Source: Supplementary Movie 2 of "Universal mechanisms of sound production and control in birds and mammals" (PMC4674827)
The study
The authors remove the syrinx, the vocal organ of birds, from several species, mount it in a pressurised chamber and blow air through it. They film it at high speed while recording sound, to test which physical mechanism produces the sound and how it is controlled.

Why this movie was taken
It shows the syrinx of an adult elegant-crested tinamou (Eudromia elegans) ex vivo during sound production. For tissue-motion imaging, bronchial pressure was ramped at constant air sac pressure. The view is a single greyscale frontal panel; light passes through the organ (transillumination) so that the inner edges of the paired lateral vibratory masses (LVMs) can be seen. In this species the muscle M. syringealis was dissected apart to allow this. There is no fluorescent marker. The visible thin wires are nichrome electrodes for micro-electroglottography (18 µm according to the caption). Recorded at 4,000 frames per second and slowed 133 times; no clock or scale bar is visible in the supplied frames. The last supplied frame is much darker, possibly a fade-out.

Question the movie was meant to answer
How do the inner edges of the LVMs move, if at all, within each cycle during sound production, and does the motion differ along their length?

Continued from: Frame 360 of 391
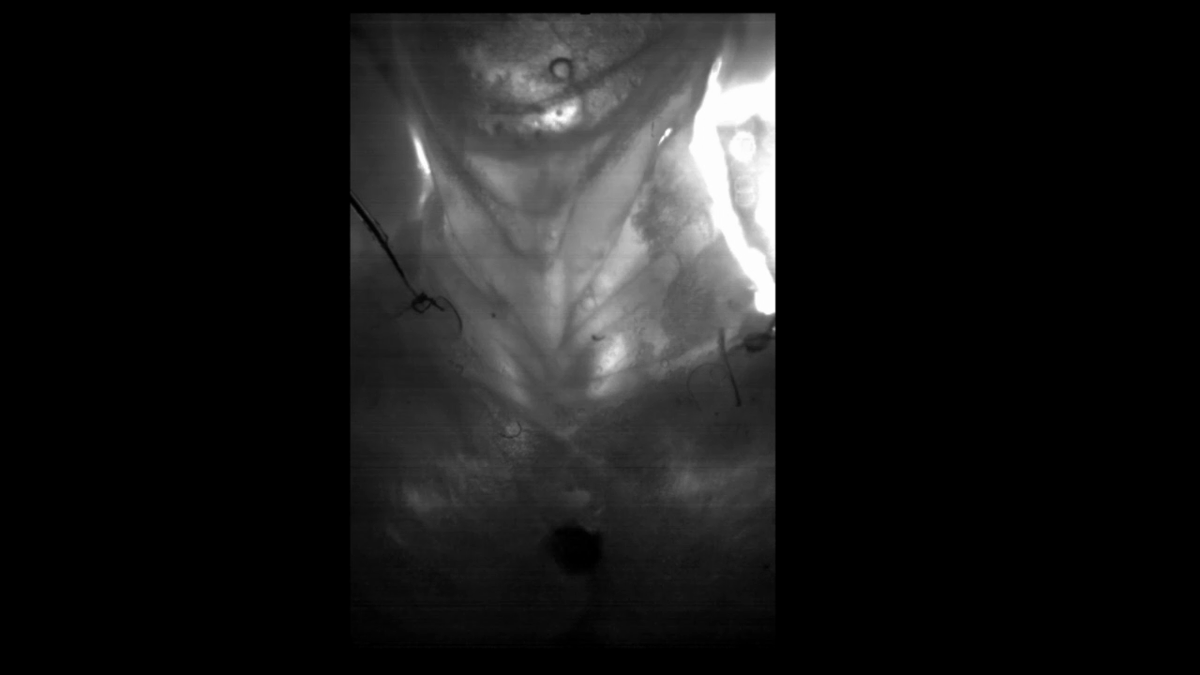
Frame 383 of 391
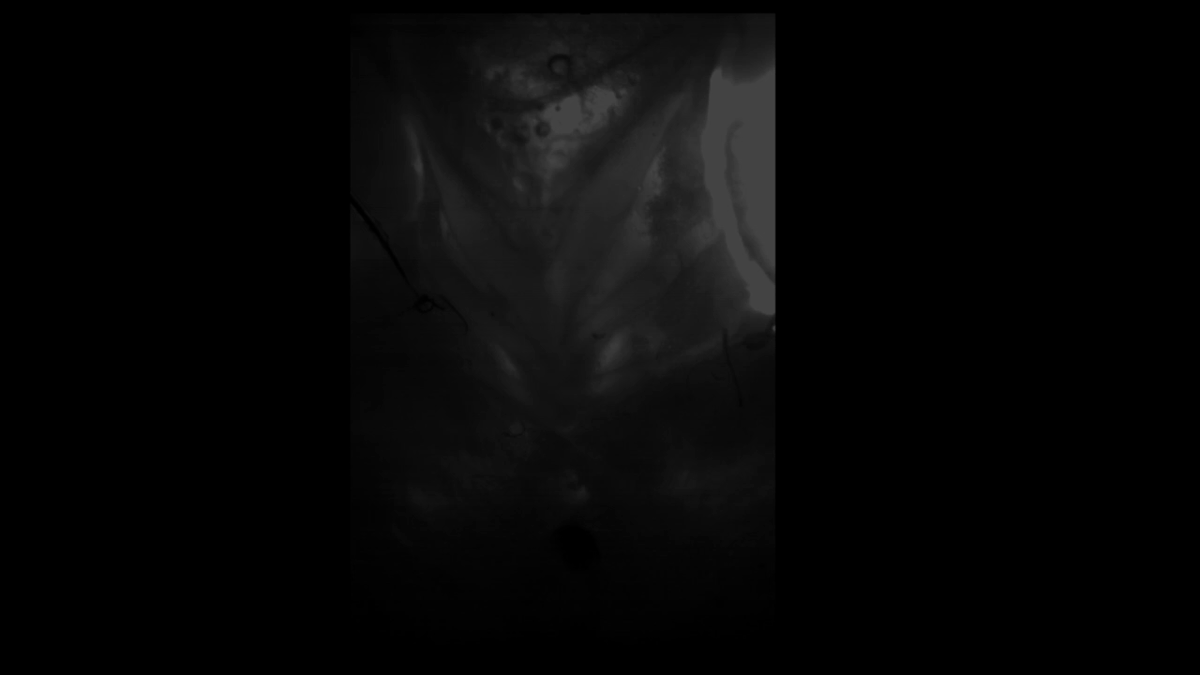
The tinamou syrinx is still oscillating when the movie ends, and the wave along its inner LVM edges keeps its order; the even dimming, which also turns saturated areas flat grey, is a fade-out and not tissue blocking light. The interval begins with the arched front over the crotch and the junction lit. The crotch then opens wide as the junction darkens, and closes from its narrow end over roughly 1 to 1.5 ms. The junction relights as the arched front advances, light returns at the rim and through the midline seam, and the crotch reopens while the junction dims relative to its surroundings. The slit beyond the junction again brightens with the crotch.

The walls now take about 16 to 17 frames to repeat (about 235 to 250 Hz), which continues the slowing seen over the preceding cycles; pressure may cause it, but is not shown.

So the edges move within every cycle and out of phase along their length. That favours flow-driven, vocal-fold-like vibration over a pure whistle, with airflow and elastic recoil probably sustaining it. Flow direction, true contact and sound remain unseen here.

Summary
The tinamou syrinx turns steady airflow into vibration of the LVMs, the soft cushions in the airway wall. The muscles here are passive, so flow forces and elastic recoil probably sustain the motion. The supplied frames cover about 65 ms (frames 123 to 383) and about 18 cycles. The inner edges move in every cycle. The junction strip is brightest while tissue still covers much of the crotch, and the crotch is widest when the junction is dark, about 1.2 to 1.4 ms later, a little over a third of a cycle. A closing front then runs from the junction through the crotch, darkening the crotch from its narrow end outward in about 0.75 to 1 ms, somewhat longer at the end.

The period lengthens progressively from about 13 to 16 or 17 frames, or 3.2 to 4.2 ms (roughly 310 to 240 Hz), at junction, crotch and flank alike. Opening of the crotch is no faster than its closing. Light returns first at its wide rim, then through the midline seam within about 0.5 ms, and the arched front between them clears last. A single one-way wave is therefore too simple for the crotch, although closing runs one way throughout. The final dimming is a fade-out.

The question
The movie answers this clearly for visible motion and partly for mechanism. The inner edges, as far as transmitted light reveals them, move in every cycle and out of phase along their length. Frames 133 and 184 show the crotch largely covered; frame 315 shows the junction lit with an arched front across the crotch; frame 383 shows the crotch reopening and the junction dimming. In the dove filmed for the same study, tracheal light forms a similar wedge narrowing toward the bronchi, so the wave probably runs from bronchial to tracheal side, with the airflow, as in mammalian vocal folds (PMC9533394). This favours flow-driven, vocal-fold-like vibration over a pure whistle. Overlap can mimic contact, the edges are not labelled, and flow direction, sound and electrode signals are absent, so complete closure and energy transfer remain unproven.

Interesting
First, the rhythm falls by about a fifth while the dark phase on the crotch midline shrinks from about half to about two fifths of the cycle and its bright window extends toward the junction, further than the slight drift of the whole organ explains. Bronchial pressure may tune pitch and open time together by repositioning the cushions; in the isolated zebra finch syrinx, pitch shifts smoothly with bronchial and air sac pressures (PMC7979720). I am confident of the slowing, less so of its cause. Repeating the ramp upward and downward with synchronised pressure, sound and electrode signals would test it.

Second, the crotch begins to open at its wide rim and beneath the arched front, but closes from its narrow end. Two tissue edges at different depths, or two vibration modes, could produce this. My confidence is moderate, because a projection can mislead. Imaging depth along both walls would separate these.

Third, the outer membrane and flank patches pulse with each cycle (compare frames 123, 133 and 315), the better-lit flank almost opposite to the crotch. The membrane may load the vibration or radiate sound. The motion is clear, but its function is a guess, and dissection may exaggerate it. Laser vibrometry, with the membrane damped and free, would test it.

